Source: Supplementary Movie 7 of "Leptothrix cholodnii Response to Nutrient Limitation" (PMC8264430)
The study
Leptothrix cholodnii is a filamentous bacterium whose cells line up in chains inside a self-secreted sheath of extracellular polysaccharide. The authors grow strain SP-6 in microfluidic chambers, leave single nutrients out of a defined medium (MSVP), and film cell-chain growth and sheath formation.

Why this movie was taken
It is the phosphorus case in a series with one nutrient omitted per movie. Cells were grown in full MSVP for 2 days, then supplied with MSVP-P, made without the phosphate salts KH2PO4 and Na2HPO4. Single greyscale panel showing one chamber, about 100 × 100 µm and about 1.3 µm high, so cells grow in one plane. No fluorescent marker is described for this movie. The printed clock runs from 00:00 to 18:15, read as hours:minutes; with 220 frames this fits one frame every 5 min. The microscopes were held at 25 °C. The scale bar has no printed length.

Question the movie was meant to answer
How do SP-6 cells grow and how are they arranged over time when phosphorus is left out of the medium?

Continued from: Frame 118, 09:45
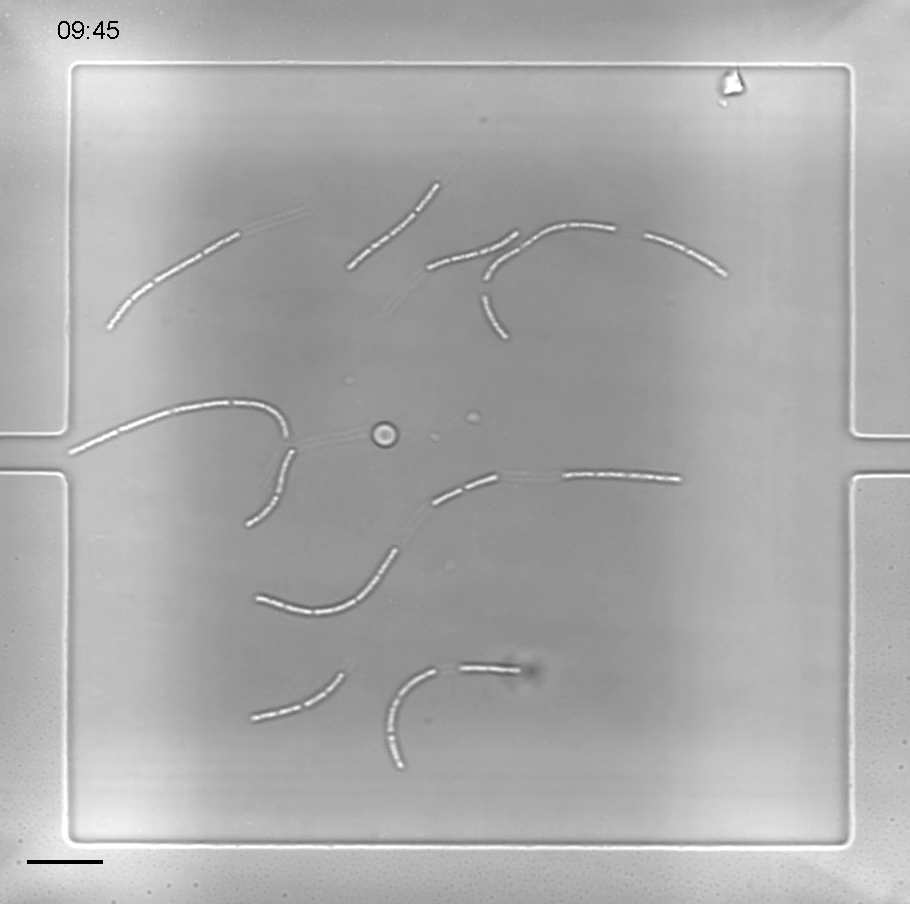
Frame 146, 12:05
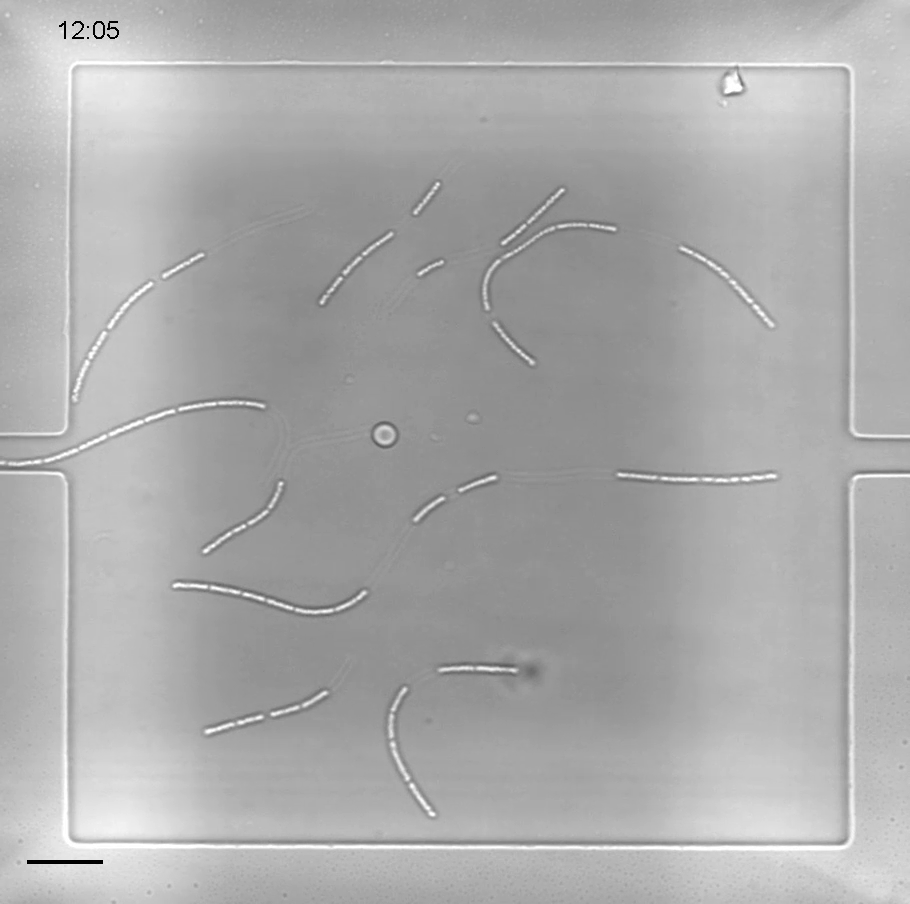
The cells are still growing without supplied phosphate, but more slowly, while their chains break into more separate segments along persistent sheaths. Measurable bodies lengthened only about 1.1–1.4-fold in 140 min, most near 1.2, a doubling time of roughly 5–13 h. This strengthens the case for slowing, probably from dwindling phosphorus reserves, although age or crowding cannot be excluded.

New gaps open within the short chain touching the S-shaped one (by about 10:20), the smaller upper chain (by 10:50) and the upper-left chain (by 11:20), and the split chain's short middle segment comes apart into two pieces about 2 µm apart, probably all at completed septa. The short chain's outer piece slides along its neighbour, leaving an inner piece about 8 µm behind with faint walls between them.

The curved chain enters the side channel and draws its hooked end straight, yet its paired walls keep the hook's curve. The sheath is therefore probably stuck to the chamber and stiff enough to hold its shape, while the cells slide out along it. The split chain's larger gap reaches about 15–16 µm, still spanned by walls, so sheath outlasts cell contact.

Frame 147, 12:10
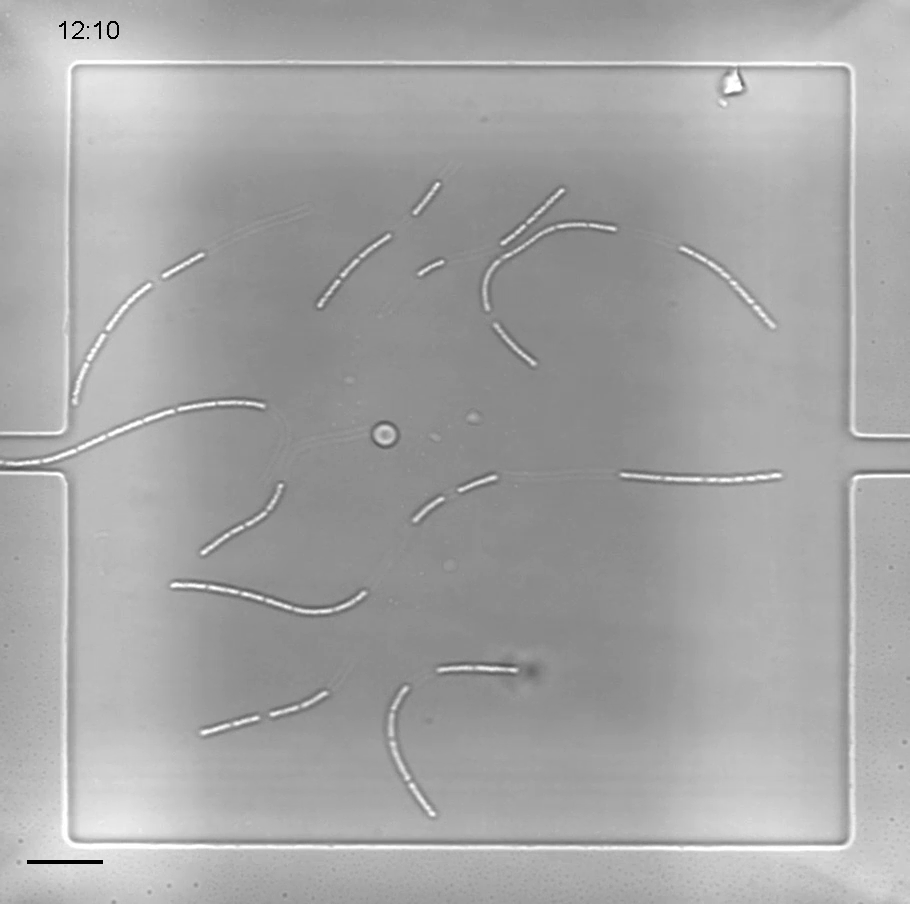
The cells mostly slide over these five minutes, and the clearest motion is the outer pieces of already broken chains leaving inner pieces that stay put. In the chain nearest the lower-left corner, the outer piece moves outward by about 0.5 µm at both ends while its inner partner barely moves, so their gap widens from about 1.0 to 1.5 µm. The smaller upper chain's longer piece retreats similarly from its partner, and the split chain's outer segment shifts 0.5–0.6 µm with little change in length.

Because empty space separates these partners, the inner cells cannot be pushing by direct contact. Each moving piece therefore probably generates its own drive, by gliding or secreting sheath behind it, although secreted material filling the gap could also push. Pieces move in different directions, which again argues against uniform flow.

No new separation or septum is clear. Some sheath walls look fainter, probably from focus, and growth is too small to measure.

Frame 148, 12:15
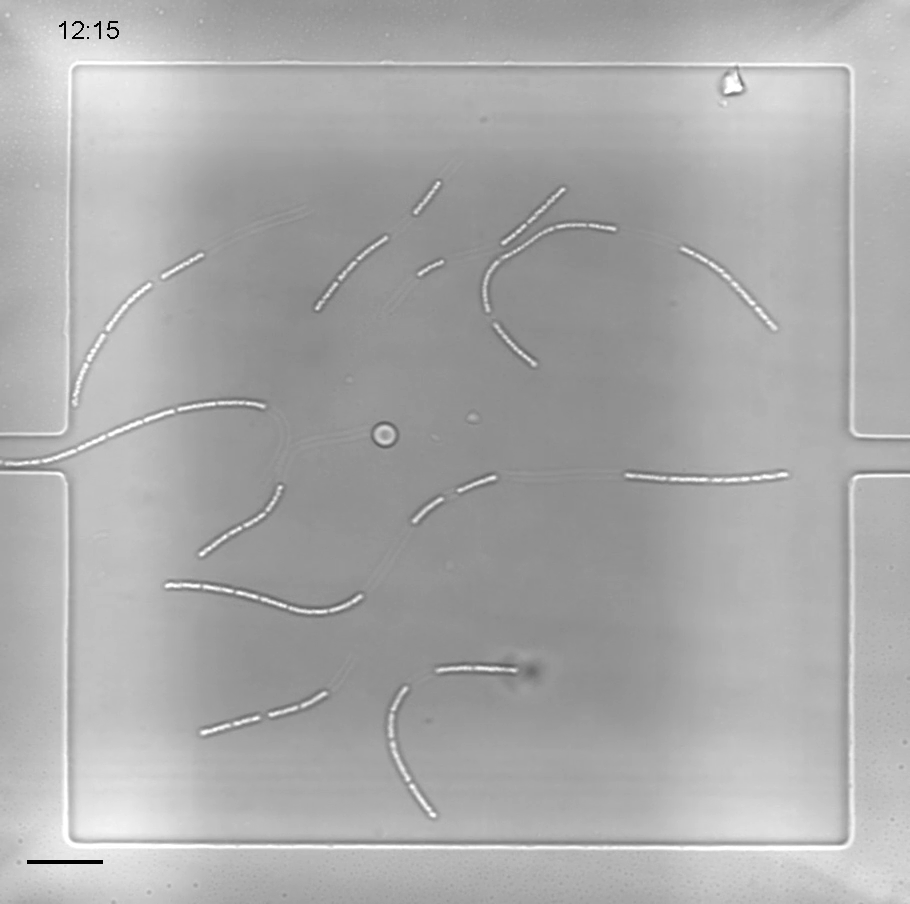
The cells keep sliding through their sheaths, and the split chain spreads in both directions at once. Its lower segment moves about 0.8 µm away at both ends, while the outer segment on the other side moves 0.6–0.8 µm the opposite way. The short middle pieces stay put, so both gaps widen. Bodies this long, doubling in 5–13 h, should lengthen by only about 0.1–0.3 µm in five minutes, so most of this motion is translocation, probably by gliding or sheath secretion.

Sliding also stops and starts. The outer piece near the lower-left corner, which advanced a moment ago, now holds still, so its gap is no longer widening. The smaller upper chain's longer piece continues its retreat by about 0.5 µm. This unevenness suggests drive or sheath adhesion varies locally and over time.

Paired walls look clearer, probably from focus, and again line the space vacated by the lower segment. No new separation or septum is clear.

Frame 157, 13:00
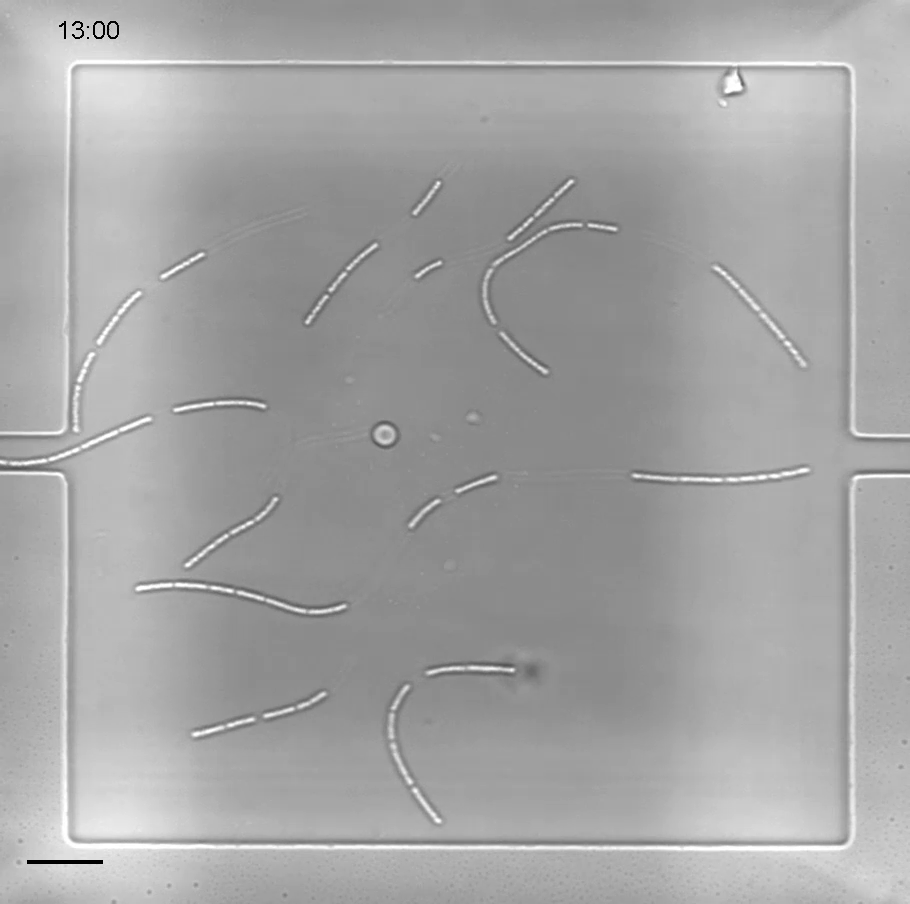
The chains keep breaking at places that already looked like division sites, and the pieces on the two sides then behave differently. The curved chain parts between 12:30 and 12:40. Its outer piece slides on into the side channel, opening a gap of about 3 µm, while its inner piece stays put. The upper-left chain opens a second gap over the same interval, and its leading piece turns along the chamber wall. Uneven movement probably pulls weakly joined daughters apart once septa are complete.

The S-shaped chain's right piece moves fastest, its trailing end about 5 µm and its leading end about 6 µm, straightening as it goes; this is mostly translocation. At the dark patch the opposite happens: the inner piece lengthens toward its partner and narrows their gap, so empty sheath can be refilled.

Long pieces lengthen only about 6–9% in 45 min, a doubling time of roughly 6–9 h, so growth remains slow but has not stopped. The hook's sheath looks fainter, probably from focus.

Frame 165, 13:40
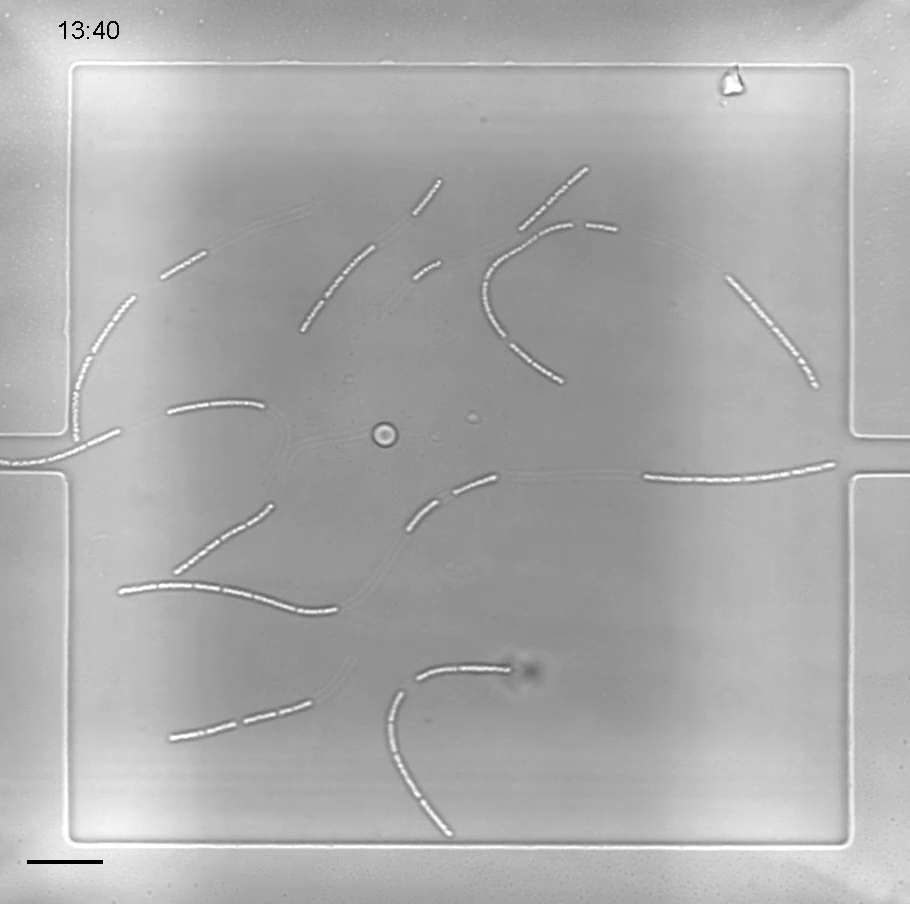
The cells still translocate more than they grow, and neighbouring pieces can now move as a set. Near the lower-left corner the inner piece, which barely moved earlier, follows its outer partner by 2–3 µm while their gap stays near 1 µm. It straightens as it leaves a curved stretch of sheath. Both pieces may be driven independently, or secreted material between them may couple them.

The S-shaped chain's loop slides away from the short cell at its upper end, which stays put, so a slight break there widens to nearly 2 µm. The straight chain alongside moves the opposite way, again arguing against uniform flow. The curved chain's outer piece withdraws about 4.5 µm farther into the side channel, doubling its gap.

The hook's empty sheath is clear again, confirming that its fading was optical. Longer pieces lengthen roughly 4–9% in 40 min, a doubling time of about 5–12 h, so growth without supplied phosphate remains slow but continues.

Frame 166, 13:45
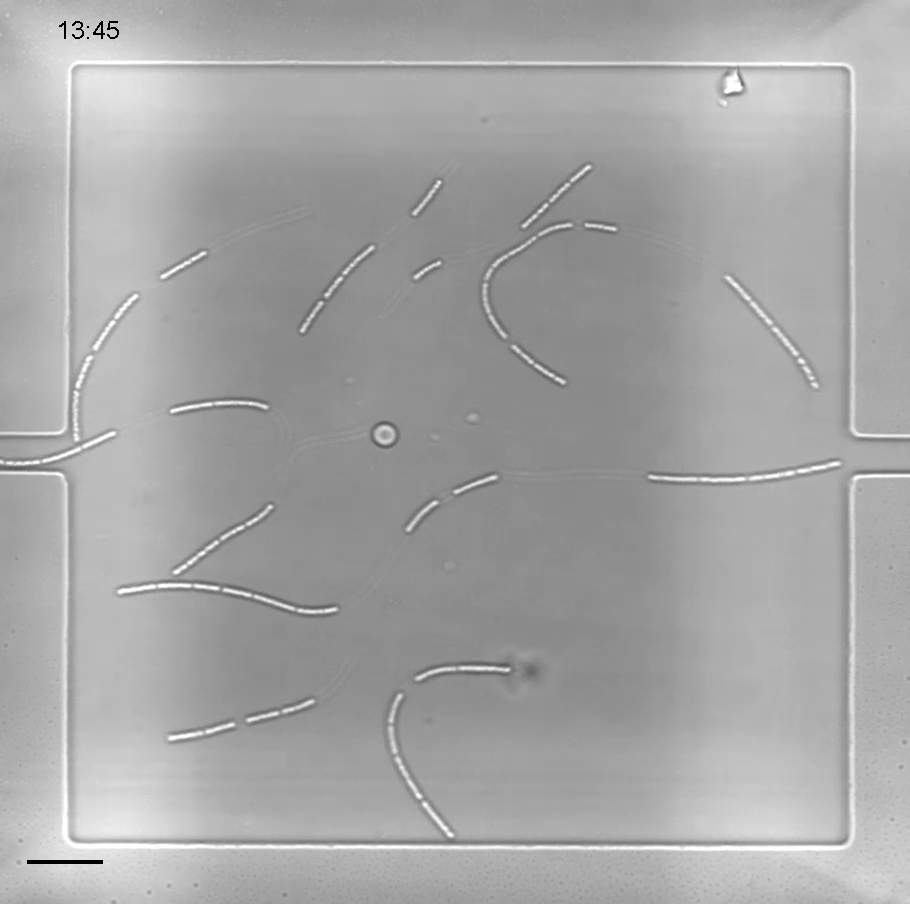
The cells still mainly slide, and some short pieces now reverse within their sheaths. The inner piece near the lower-left corner, which had been following its outer partner, shifts back by about 0.4 µm into the sheath it had vacated, while the outer piece creeps on. Their gap therefore widens slightly, weakening the idea that secreted material couples them. The curved chain shows the same pattern: its inner piece moves about 0.5 µm back toward the empty hook as the outer piece withdraws a similar distance into the side channel. Opposite motion fits independent drive, but material swelling or being secreted in the gap could also push the two apart.

The split chain's far outer segment moves 0.6–0.8 µm at both ends as one unit, whereas the S-shaped chain's right piece, recently the fastest, barely moves. In the upper-left chain a break in the leading piece looks clearer as its rear part backs up slightly, possibly a separation beginning. Growth is too small to measure.

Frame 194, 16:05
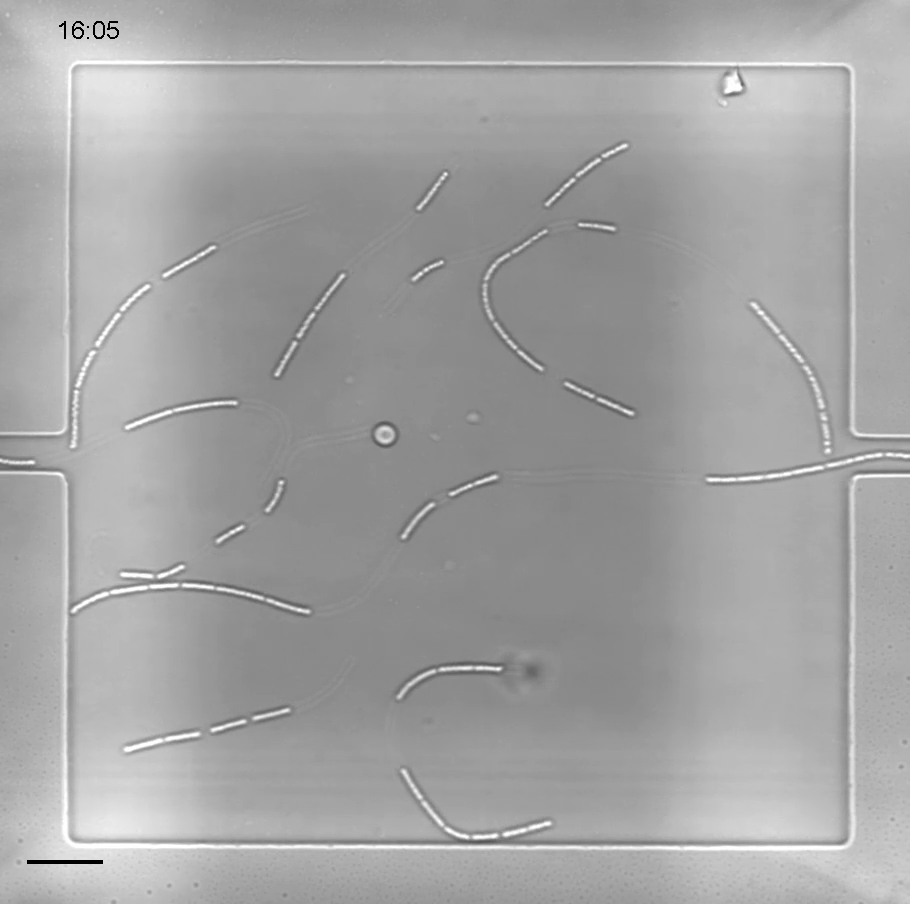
The cells still grow without supplied phosphate, but slowly. Most measurable pieces lengthen about 1.1–1.2-fold in 140 min, a doubling time of roughly 9–14 h, so slowing is clearer, though phosphorus shortage is only its probable cause.

Chains keep fragmenting. The curved chain's neighbour opens at its middle from about 14:55 and is in four pieces by 16:00: the outer pair kinks against the split chain's lower segment, while the innermost piece snaps back about 3 µm into vacated sheath within five minutes, between 15:55 and 16:00. Blocked growth or sliding may have buckled weak junctions, and so sudden a recoil suggests release of a held junction. The S-shaped chain's lower break widens to over 3 µm, and the lower-left inner piece divides in two.

Obstacles redirect movement. The outer piece from the dark patch bends along the chamber wall, trailing a gap of over 9 µm. The upper-left chain, nearly stalled at the side-channel mouth, instead extends backward, partly refilling its gap; its suspected new separation has not opened. Other pieces enter both side channels, again arguing against uniform flow.

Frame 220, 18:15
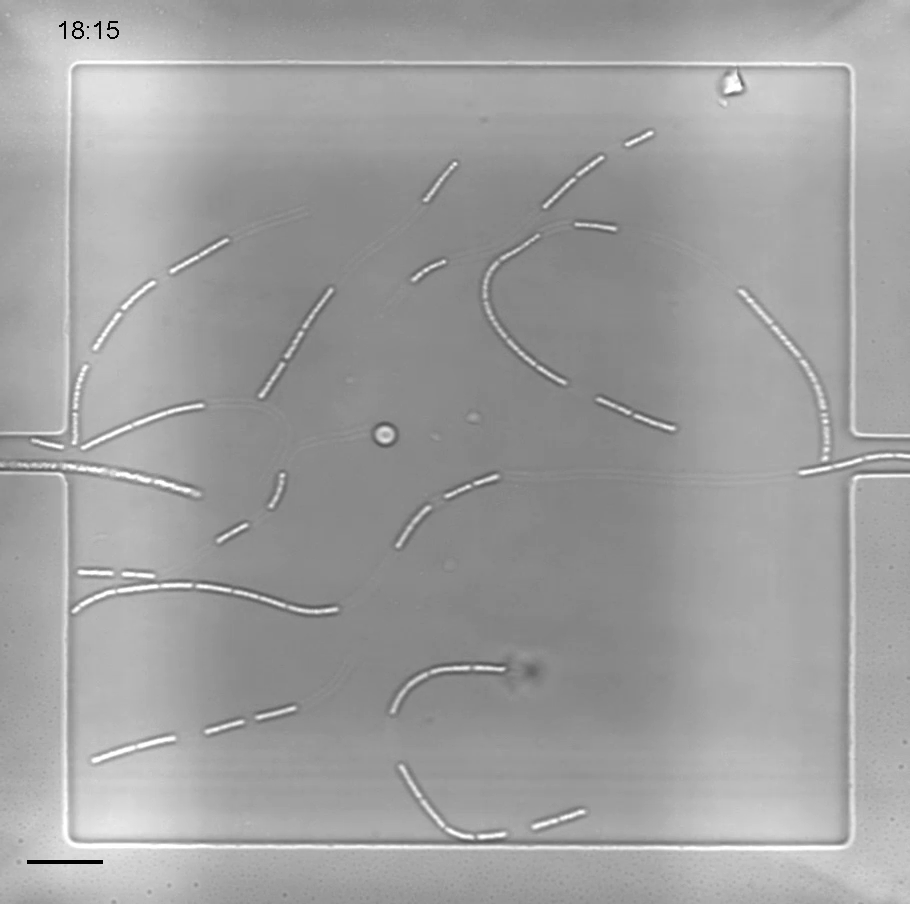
The cells still lengthen without supplied phosphate, but more slowly: most measurable pieces gain only 6–14% in 130 min, a doubling time of roughly 12–25 h. This fits deepening phosphorus limitation, although the companion full-medium movie ends at 10:30, so age and crowding at this late stage have no control. No cell visibly lyses.

Chains keep fragmenting: the upper-left chain, the straight chain beside the S-shaped loop and the piece bent along the chamber wall each open gaps of about 2–4 µm, probably at finished septa. The earlier kinked pair straightens and separates as its outer piece slides about 5 µm, consistent with relief of buckling.

Blocked pieces grow backward into empty sheath, as when the split chain's lower segment, stopped at the wall, extends its inner end about 3.5 µm. Its outer partner slides on, stretching the wall-lined gap to nearly 40 µm.

A thicker, granular filament enters from the left channel at about 0.3 µm/min, probably from outside, so its growth history is unknown.

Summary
*Leptothrix cholodnii* cells elongate, divide across their long axis and line up in a self-made sheath. Nine sparse bodies at 00:00 doubled in length roughly every 4 h through about 05:00 without supplied phosphate, probably on internal reserves or residual phosphate; full-medium chains in the companion movie double about every 2.2 h. Growth then slowed, to roughly 4–8 h per doubling by 09:35 and 12–25 h by 18:15. Chains that could be followed completely still gained about 4–10-fold in total length, and no cell visibly lysed.

Most chains were continuous at first. From about 05:00–07:15 gaps opened, probably at completed septa, and pieces slid apart, leaving faint paired walls that are most likely empty sheath. Fragmentation continued to the end, notably at 10:20–13:00 and after 14:55. The sheath outlasted cell contact and kept pieces on a common track, with one gap reaching nearly 40 µm. Sliding was uneven, sometimes sudden or reversed, and ran in opposite directions in neighbouring pieces. Pieces that met walls bent, stalled or grew backward into empty sheath.

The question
SP-6 cells keep growing for hours without supplied phosphorus, slow progressively and do not clearly stop by 18:15. They begin as mostly continuous chains (00:00, 04:55), then become files of separated short pieces along persistent sheath (09:45, 13:00, 18:15). Companion movies support nutrient shortage as the cause. With full medium, chains kept their growth rate and stayed unbroken past 70 µm until that movie ended at 10:30; without potassium, they also stayed unbroken to 09:55. Wide gaps did appear without nitrogen or carbon, so gapped sheaths are not specific to phosphorus. Limits remain: the comparison is one chamber per medium, the full-medium movie does not cover the last eight hours, residual phosphate was not measured, sheath is unlabelled, and some pieces left through side channels.

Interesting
Pieces translocate beyond what growth explains, across empty gaps and in opposite directions (09:45, 12:15), with occasional reversal (13:45). Each piece may glide or be pushed by secreted material. *L. ochracea* chains were reported leaving their sheath at 1–2 µm/min (PMC5037351), about ten times faster. I am confident of the motion, not its cause. Tracking fluorescent beads would test flow; blocking elongation or using sheathless and motility mutants would test the drive.

Vacated sheath kept the curved chain's hook shape after its cells straightened and left, and was still visible at 18:15. It is probably stiff and surface-bound, a lasting track that cells can re-enter. I am fairly confident; pulse-labelled sheath polysaccharide would show whether walls are old or newly made.

Roughly two to three doublings in total length occurred after withdrawal. Polyphosphate or recycled RNA could pay for this, with dilution through growth causing the slowdown; phosphate-starved *E. coli* lose RNA while keeping low protein synthesis for hours (PMC9814008). For these cells it is a guess, since the granules are unidentified. Polyphosphate staining, a polyphosphate-kinase mutant and phosphate re-addition at 18 h would test it.

